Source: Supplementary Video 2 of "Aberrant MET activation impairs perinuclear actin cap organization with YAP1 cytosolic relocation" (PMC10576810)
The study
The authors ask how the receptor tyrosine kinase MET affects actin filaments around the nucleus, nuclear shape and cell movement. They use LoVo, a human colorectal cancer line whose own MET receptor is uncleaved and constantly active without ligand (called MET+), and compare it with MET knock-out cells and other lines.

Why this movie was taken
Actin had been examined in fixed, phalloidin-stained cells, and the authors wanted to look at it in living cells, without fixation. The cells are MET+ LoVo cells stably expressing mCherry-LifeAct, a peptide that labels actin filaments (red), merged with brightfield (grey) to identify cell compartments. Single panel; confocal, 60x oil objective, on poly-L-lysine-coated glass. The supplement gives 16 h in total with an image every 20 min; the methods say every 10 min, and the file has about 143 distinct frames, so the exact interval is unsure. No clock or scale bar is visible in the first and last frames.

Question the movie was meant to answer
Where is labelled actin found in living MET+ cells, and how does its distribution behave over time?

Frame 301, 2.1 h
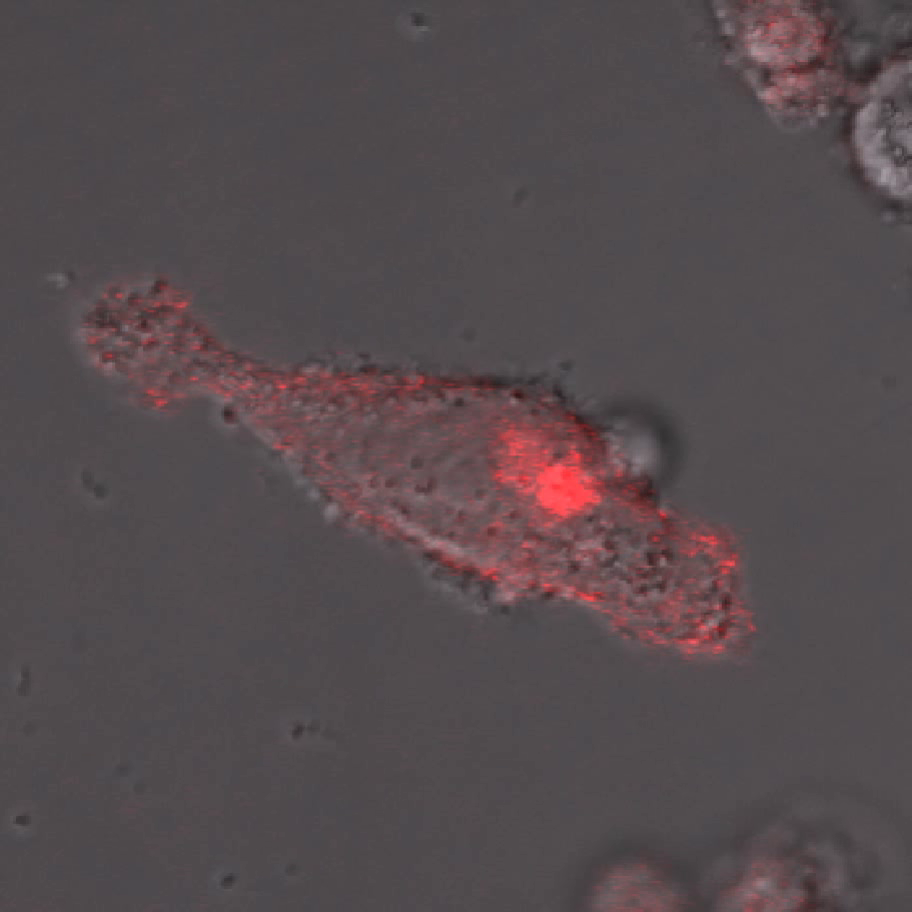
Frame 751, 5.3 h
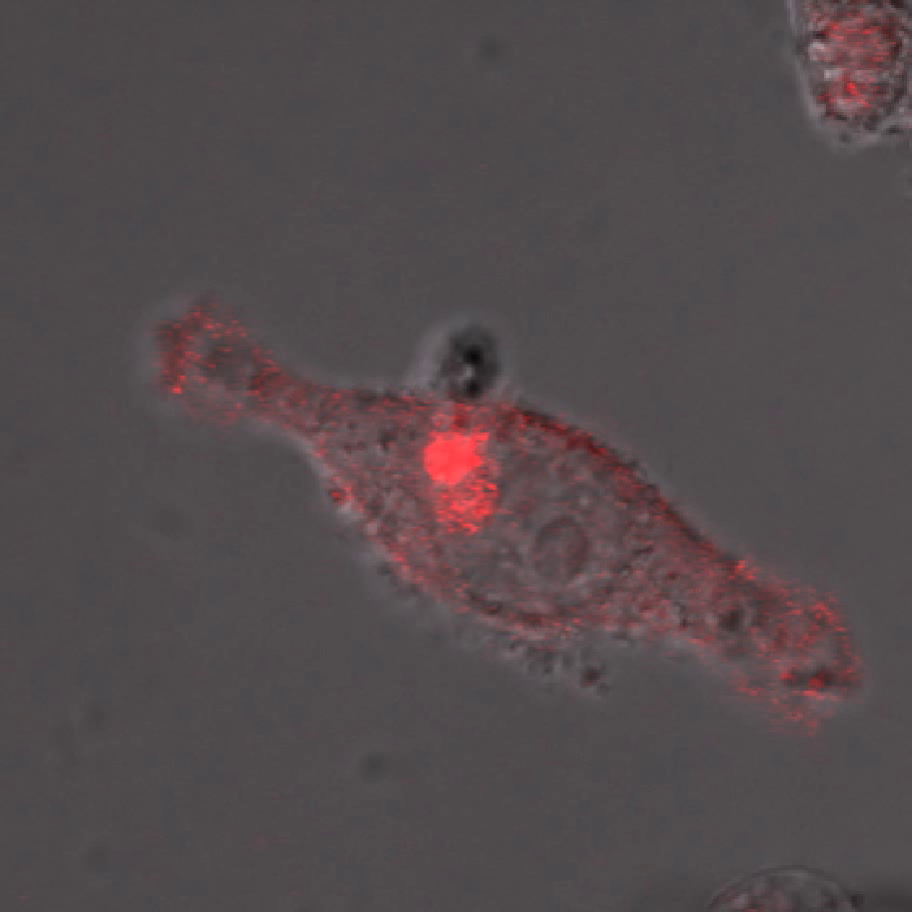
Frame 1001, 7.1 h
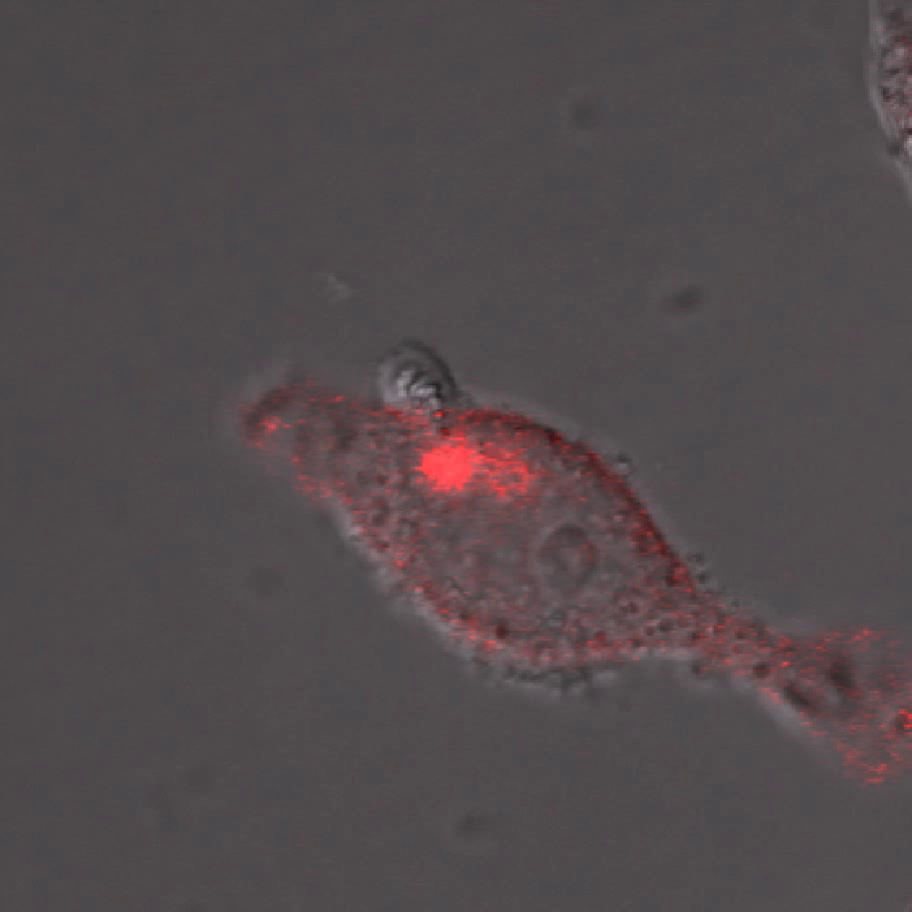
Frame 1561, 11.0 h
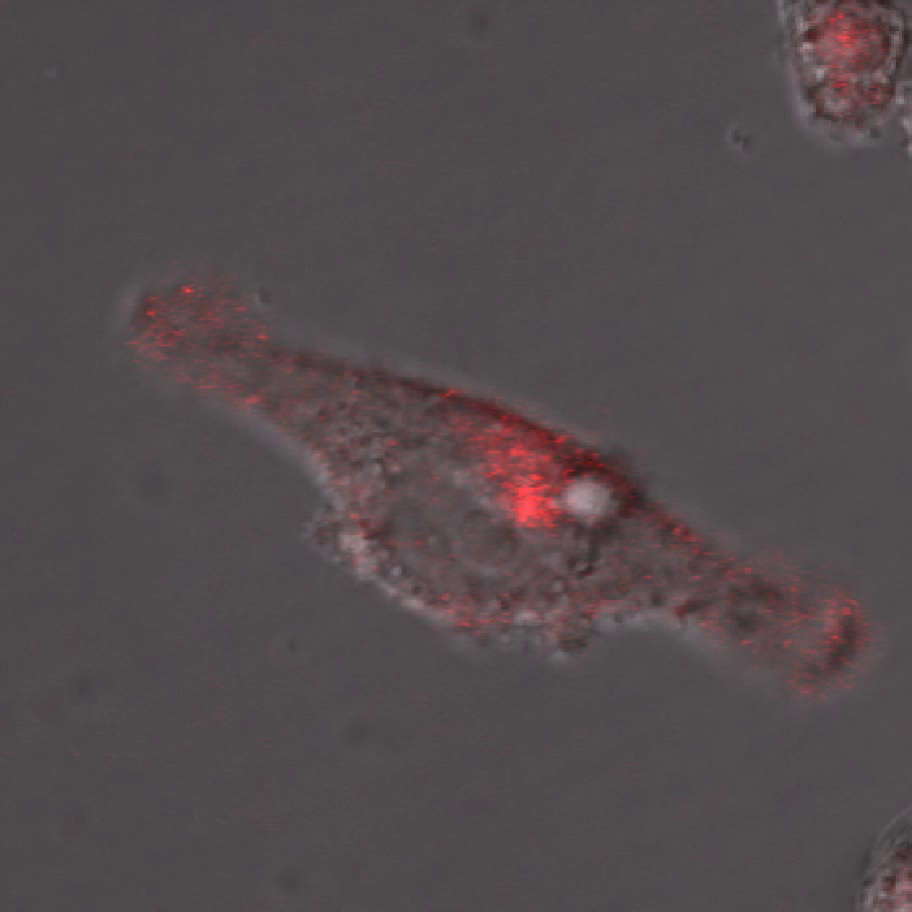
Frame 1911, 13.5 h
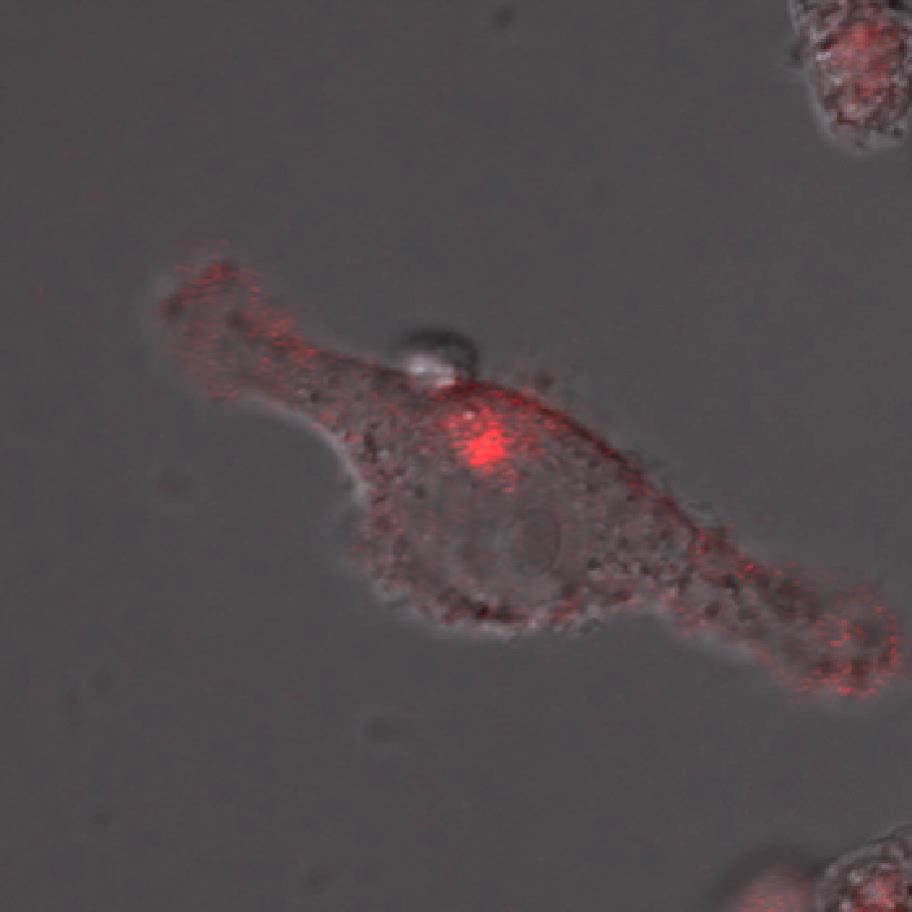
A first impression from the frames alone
The side of the nucleus that holds the LifeAct mass tends to match the pad toward which the cell body has shifted. The notes describe axial sliding of the mass and reversible stalk asymmetry separately. Seen: with the mass on the lower-pad side of the nucleolus (2.1 to 2.3 h, 11.4 to 12.3 h) cytoplasm sits toward the lower pad and the upper arm is the longer or thinner one. With the mass on the upper-pad side (3.7, 5.0, 6.9 to 7.3, 14.2 to 14.6 h) the body sits toward the upper pad and the lower arm is long. Some views are neutral, such as 5.3 and 10.5 h. Inference: the mass may mark a centrosome- or Golgi-linked polarity that flips between the ends, so this apparently non-migrating cell may be switching its front-rear axis repeatedly without releasing either pad. Which comes first is unknown.

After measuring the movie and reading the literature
Actin clump and cell body share slow shifts
In one cancer cell stretched between two sticky ends, the bright actin clump tends over hours to lie on the side of the nucleus facing the end the cell body has shifted towards, but the body shifts are small, the two do not move together step by step, and the ends show no sign of the cell swapping front and back.

What cannot be tested comes first. There is one cell, with 46 distinct views and three axial changes of side. No marker identifies the LifeAct mass, and none of the five other movies opened offers a second suitable cell. Nothing here extends beyond this cell.

The first reader saw that the mass lies on the side of the nucleus facing the pad the body has approached. I segmented every view, picked the nucleolus, and measured body position. A granular sphere stuck outside the cell travels with the mass and widens the outline beside it; left in, it inflates the relation (r 0.63-0.72), and cutting it out as a disc removes cell and deflates it. On the side of the cell without the sphere, r is 0.59 with the nucleolus and 0.60 with the LifeAct-dark nuclear region; two-sided p values run from 0.003 to 0.024. It is not caused by cropping of the lower pad. So an association over the whole series is there.

It is slow and small. Block means of body position span about 4% of cell length. View-to-view changes do not agree, there is no positive relation within views 0-8 or clearly within 9-30, and the views the reader did not cite give only 0.10-0.20. Arm asymmetry has the claimed sign in 28 of 39 non-neutral views. I call the observation partly confirmed.

The interpretation, a centrosome- or Golgi-linked axis that flips front and rear, is not supported. If an end became the front, its pad might enlarge or gain actin; in 24 uncropped views neither pad area nor pad LifeAct follows the mass. Neither signal leads. The paper's electron microscopy describes patches as groups of internalised microvilli-like structures. Pad advance could not be measured.

The stronger pattern is different: 15 transverse crossings, made together with the sphere (axial r 0.97, transverse 0.91; steps 0.87). A dark granule lies between the two in most of eight magnified views. What the sphere is, and which moves which, is untested.

The paper already reports patches rotating around the nucleus and MET+ cells meandering, and Supp. Fig. 3a shows this cell. It does not, in what I read, relate patch side to body position. Back-and-forth two-ended cells are known elsewhere (PMC9395190).

Most likely this is packing or shared slow drift. A test needs many bipolar cells with nuclear and centrosome labels and uncropped pads.

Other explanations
1. Coincidence of slow signals in one cell (about 30%). For: 3 flips, no within-run link over views 0-30, uncited views r 0.10-0.20. Against: two-sided p 0.003-0.024 on the sphere-free side; those tests assume stationarity that 3 flips cannot establish.
2. Front-rear polarity flipping with a centrosome- or Golgi-linked mass (about 5%). Tests it needs: markers (cannot be run); pad response (run, came out against): in 24 untruncated views mass side does not predict lower/upper pad area (r = -0.03 or 0.15, p 0.89 or 0.48) or pad LifeAct (r = -0.12 or 0.04, p 0.56 or 0.84). Pad advance was not measured, because the lower pad is cropped in 22 views and there is no fixed landmark. No lead or lag. TEM in the paper describes patches as groups of internalised microvilli-like structures.
3. Measurement artefact from the sphere (about 10%). It inflates r when kept and disc removal deflates it; the sphere-free side still gives 0.59-0.60. The void finder may be pushed away from the bright patch; the hand-picked nucleolus agrees. Cropping biases against the claim.

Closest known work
Nearest opened: PMC10576810 (source). Same cell, patch rotation and unpolarised movement already reported. Left as new: only the slow axial association with body position, in 1 cell, and the sphere-patch coupling.
PMC9395190 (opened at passages): fibroblasts in 3D matrix, some moving back and forth about a fixed position with contraction on both sides of the nucleus and microtubule-linked polarity. Same two-ended behaviour; no actin patch, other cell type and matrix.
PMC9179490 (abstract only): centrosome versus nucleus position in migrating Dictyostelium; similar measure with a real marker.
PMC9982589 (abstract only): actin couples tips to nucleus on 1D fibres; similar geometry, no patch.
PMC12307229 (abstract only): central actin pool between cell front and nucleus in compressed leukocytes; similar place, different cell and role.

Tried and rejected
Tests that failed the claim: step changes, within-run correlation over views 0-30, uncited views, pad area and pad LifeAct, width thresholds 0.7-0.8 with nucleolus, nucleolus fraction as outcome (r = 0.17), disc-cut arm asymmetry without the first nine views (0.05), disc 70 px in untruncated views (0.01 or 0.16).
Tests it passed: sphere-free side, nuclear-void reference, low-confidence nucleoli dropped (0.58 or 0.62), cropping sensitivity.
Rejected: simple rigid rolling of nucleus with patch (transverse nucleolus versus mass r = -0.04).
Corrected from my first draft: disc removal of the sphere biased r downward; view 8 is not the most lopsided view overall (views 39, 12, 14, 10 exceed it), only the most lopsided toward the lower pad.
Positive control: the same coordinates recover the visible sphere-patch coupling (0.97 and 0.91).

